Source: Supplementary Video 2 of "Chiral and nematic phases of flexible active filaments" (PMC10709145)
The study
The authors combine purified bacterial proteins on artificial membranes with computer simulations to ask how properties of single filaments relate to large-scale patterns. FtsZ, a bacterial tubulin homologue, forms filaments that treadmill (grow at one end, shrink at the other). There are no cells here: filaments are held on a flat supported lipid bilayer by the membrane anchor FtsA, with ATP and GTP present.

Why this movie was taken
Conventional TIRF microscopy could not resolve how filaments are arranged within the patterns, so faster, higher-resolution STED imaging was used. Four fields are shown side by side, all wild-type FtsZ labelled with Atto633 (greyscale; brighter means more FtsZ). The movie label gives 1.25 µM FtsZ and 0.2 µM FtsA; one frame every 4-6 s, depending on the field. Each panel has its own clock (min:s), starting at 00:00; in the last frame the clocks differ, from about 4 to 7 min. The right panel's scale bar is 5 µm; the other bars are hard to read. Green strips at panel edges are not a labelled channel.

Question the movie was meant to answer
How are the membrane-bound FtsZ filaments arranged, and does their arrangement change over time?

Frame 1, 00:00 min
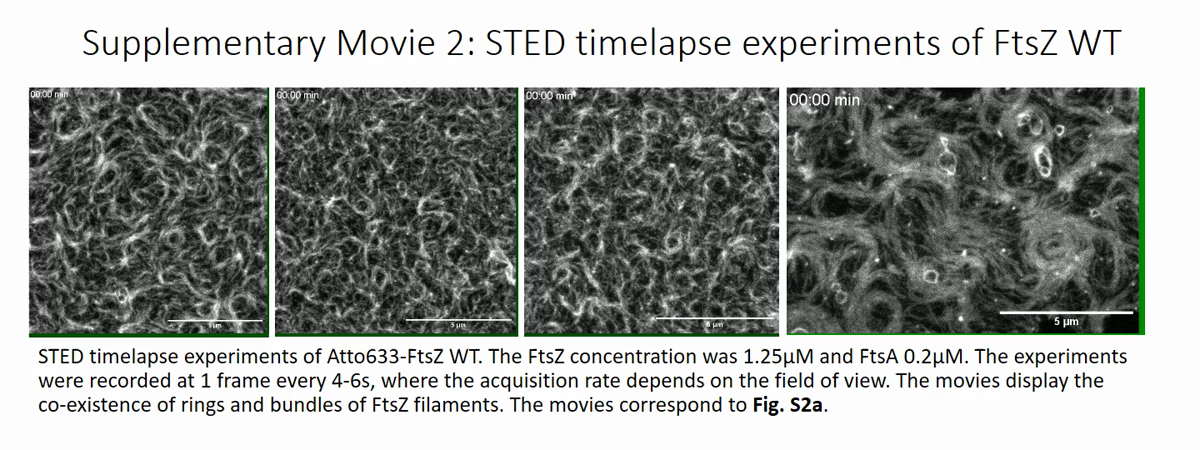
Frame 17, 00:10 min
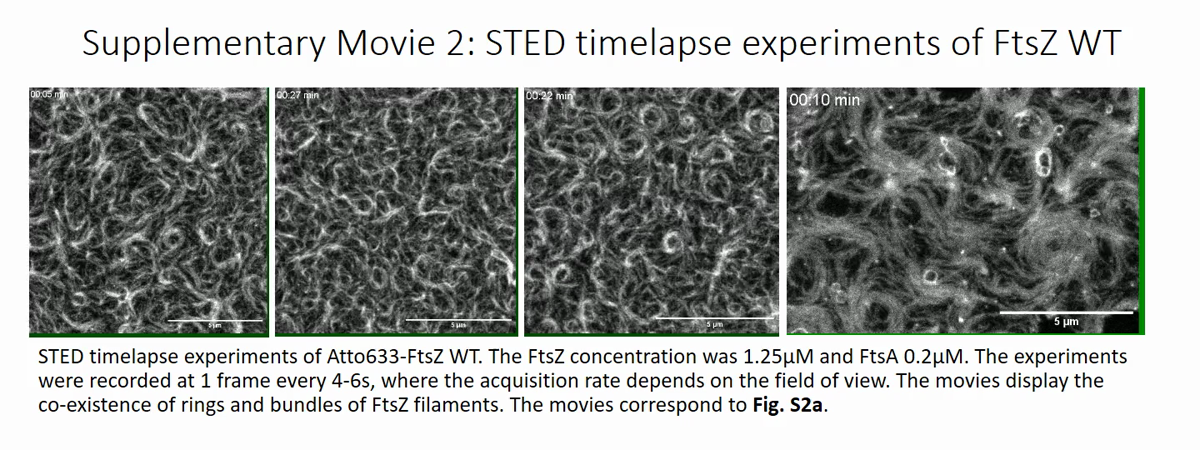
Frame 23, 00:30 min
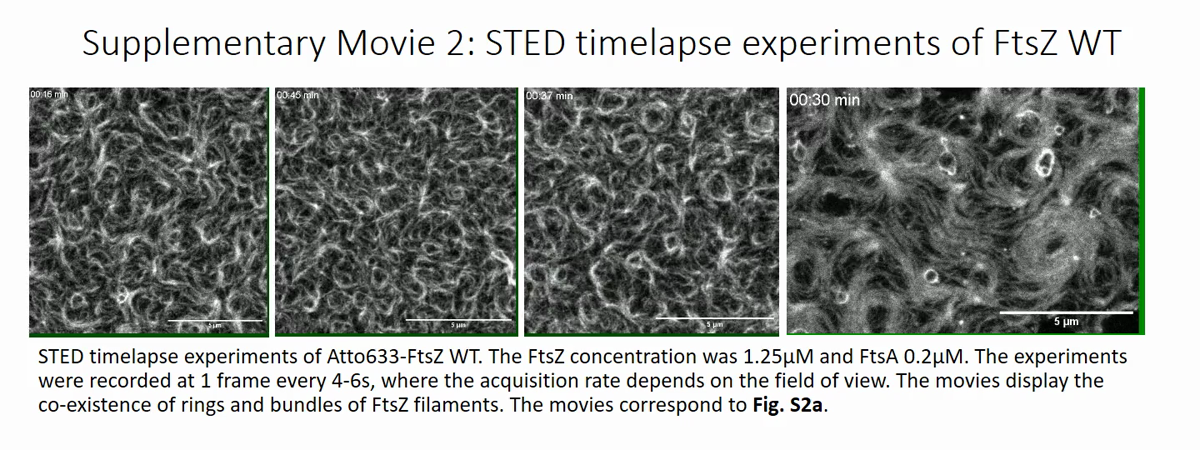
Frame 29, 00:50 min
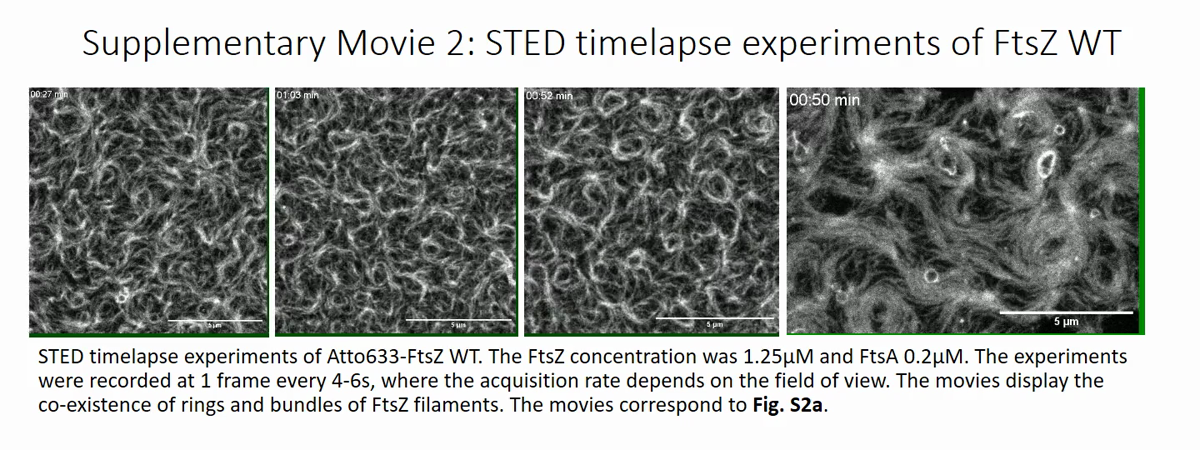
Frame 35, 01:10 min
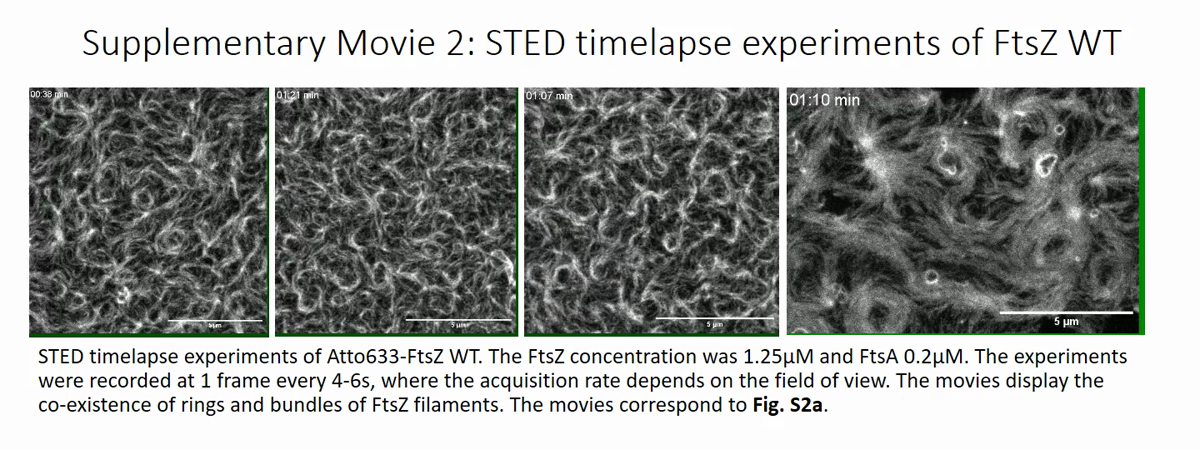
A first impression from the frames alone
FtsZ-coated loop narrows and pinches into a lasting two-lobed figure of eight. Seen: the largest loop is an open oval about 1.3 µm long at 0:00. It becomes kinked and rounder by 1:30–2:30 (about 0.9 µm wide), narrows by 4:10, and is a waisted figure of eight under 0.5 µm wide from about 4:50 to 5:50. Its place stays nearly fixed. The small round loop below the stream keeps a diameter of about 0.5 µm, so shrinkage is not shared by every loop. From about 2:50 a dense focus radiates beside the loop, and around 3:20–3:40 a thick arc ends on it. Established: FtsZ can deform or constrict soft lipid membranes in some reconstitutions. Inference: this could be an attached vesicle or membrane fold whose FtsZ coat, or bundles pulling on it, reshapes and pinches it. Deflation, flattening onto the bilayer or a rotating vesicle could give the same outline.

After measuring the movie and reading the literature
One side of a fixed double loop collapses
In one STED field, one bright FtsZ-coated double loop keeps its small side unchanged while its large side flattens to about half its area; the two sides were already separate in all 36 images, so nothing is seen to pinch, and whether FtsZ causes the flattening is untested.

The loop changes shape, but nothing is seen to pinch. The bright outline in the right STED field has two compartments from the start: a large oval and a small round lobe at its lower end. The wall between them passes a line test in 36 of 36 distinct images, 26 of 26 of them before the collapse, against a single-loop control, and the paper's own still shows it. The small lobe stays 0.30 µm wide (0.26-0.34), and its slight shift equals that of a control loop, so it is drift. The large lobe keeps about 0.25-0.28 µm² until clock 3:50, then falls to 0.125 µm² and 0.29 µm width from 4:40. The figure of eight is an old junction revealed as one side goes flat.

What the object is was not tested. No lipid channel exists. Sharp rims, dark interiors and fixed places, other double loops present from the start and vesicle fusion in the preparation suggest a lipid remnant. From mid-movie to the end the area falls 38% and the outline 3%, as in deflation. Against this, the first half lost 9% of outline with 11% of area, and the object first shortened and then lengthened again, which tilt could also give. One optical section cannot separate these.

Whether FtsZ or its bundles drive the collapse was not tested either, and the count speaks against a general effect: 1 of 5 followed objects collapses. Four others, all FtsZ-coated, keep their size (the upper-middle one with noisy fits), including a pair with dense foci pressed against it. The lobe's axis follows nearby filaments no better than chance and its area does not track focus distance. Arcs do end on its corners at frames 77-82, just before collapse, and area falls as the focus brightens; both rest on one event and shared time trends. Rim dimming is shared with a control loop.

Timing is insecure: clock, caption and figure disagree. After frame 120 the last image is repeated, so 'lasting' means about eight images.

The source paper shows the loop but does not discuss it in the passages and legends read. The nearest opened work is PMC4383033, where external FtsA/FtsZ deforms liposomes; slack vesicles deformed by anchored FtsZ are also published. What remains new is one uncontrolled live event. A lipid dye, z-sections and a GTP-free control would decide.

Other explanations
1. The FtsZ coat actively reshapes it (about 15%). For: FtsA/FtsZ outside liposomes can deform them; membrane-anchored FtsZ deforms slack vesicles. Against: no new waist forms; 4 of 4 other followed, also FtsZ-coated, objects keep their size. Untested: FtsZ-free, GTP-free.
2. Bundles or the dense focus pull on it (about 10%). For: at frames 77-82 arcs end on the large lobe's corners, shortly before collapse; area falls as focus brightness rises (rho -0.66), though both trend in time, so this is weak. Against: the lobe axis follows nearby filaments no better than shifted time series (0.241 v mean 0.238; 37% of shifts as high); area is unrelated to focus distance (rho -0.05); the lower-left pair has dense foci pressed against it and keeps its size.
3. Tilt, rotation or leaving the focal plane (about 20%). For: the large lobe swings about 40° in plane and fades late (frames 111-117); its length first shortens from 0.97 to about 0.75 µm and then returns, as a tilting body could. Against: its rim is sharp to frame 108 while width is already halved; the small lobe is unchanged. Not excludable without z.
4. A filament-only ring on the flat bilayer (about 5%). Against: fixed place, cross-wall, sharp rim.
5. Acquisition or display artefact (<3%): control loops stay constant.

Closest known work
PMC4383033 (passages opened), nearest: T. maritima FtsA and FtsZ added outside liposomes, with GMPCPP, deform them; filaments lie in areas of negative curvature. Same: both proteins, outer face, vesicle reshaping. Differs: EM snapshots, another species, free liposomes. Left as new: one live event on an object stuck to a bilayer, cause unknown.
PMC8175707 (passages opened): FtsZ-YFP-mts outside deflated giant vesicles makes inward cones and coils soft tubes; no clear deformation of tense vesicles. Same: slack membranes change, tense ones do not. Differs: chimeric anchor, lipid-labelled giant vesicles.
PMC7527988 (passages opened): FtsA-FtsZ inside liposomes gives necks and buds over time. Differs: inner face, new necks form. It cites Cabré 2013 (FtsZ and ZipA induce vesicle shrinkage), nearest by title, which I did not find or open.
PMC7756778 (abstract only): FtsZ and giant-vesicle deformation in traps.

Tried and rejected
Local filament orientation and focus distance as drivers: no support. Watershed leaked on the small right and upper-middle loops; ring fits replaced it. Early watershed values for the small lobe (up to 0.39 µm) were replaced by ring fits. Apparent 0.1 µm motion of the small lobe: shared drift. Two scripts failed and were rewritten. TIRF wild-type, TIRF L169R and HS-AFM movies: no resolvable counterpart. Far-left double loop: viewed only; its upper lobe is open or unclear in several frames.

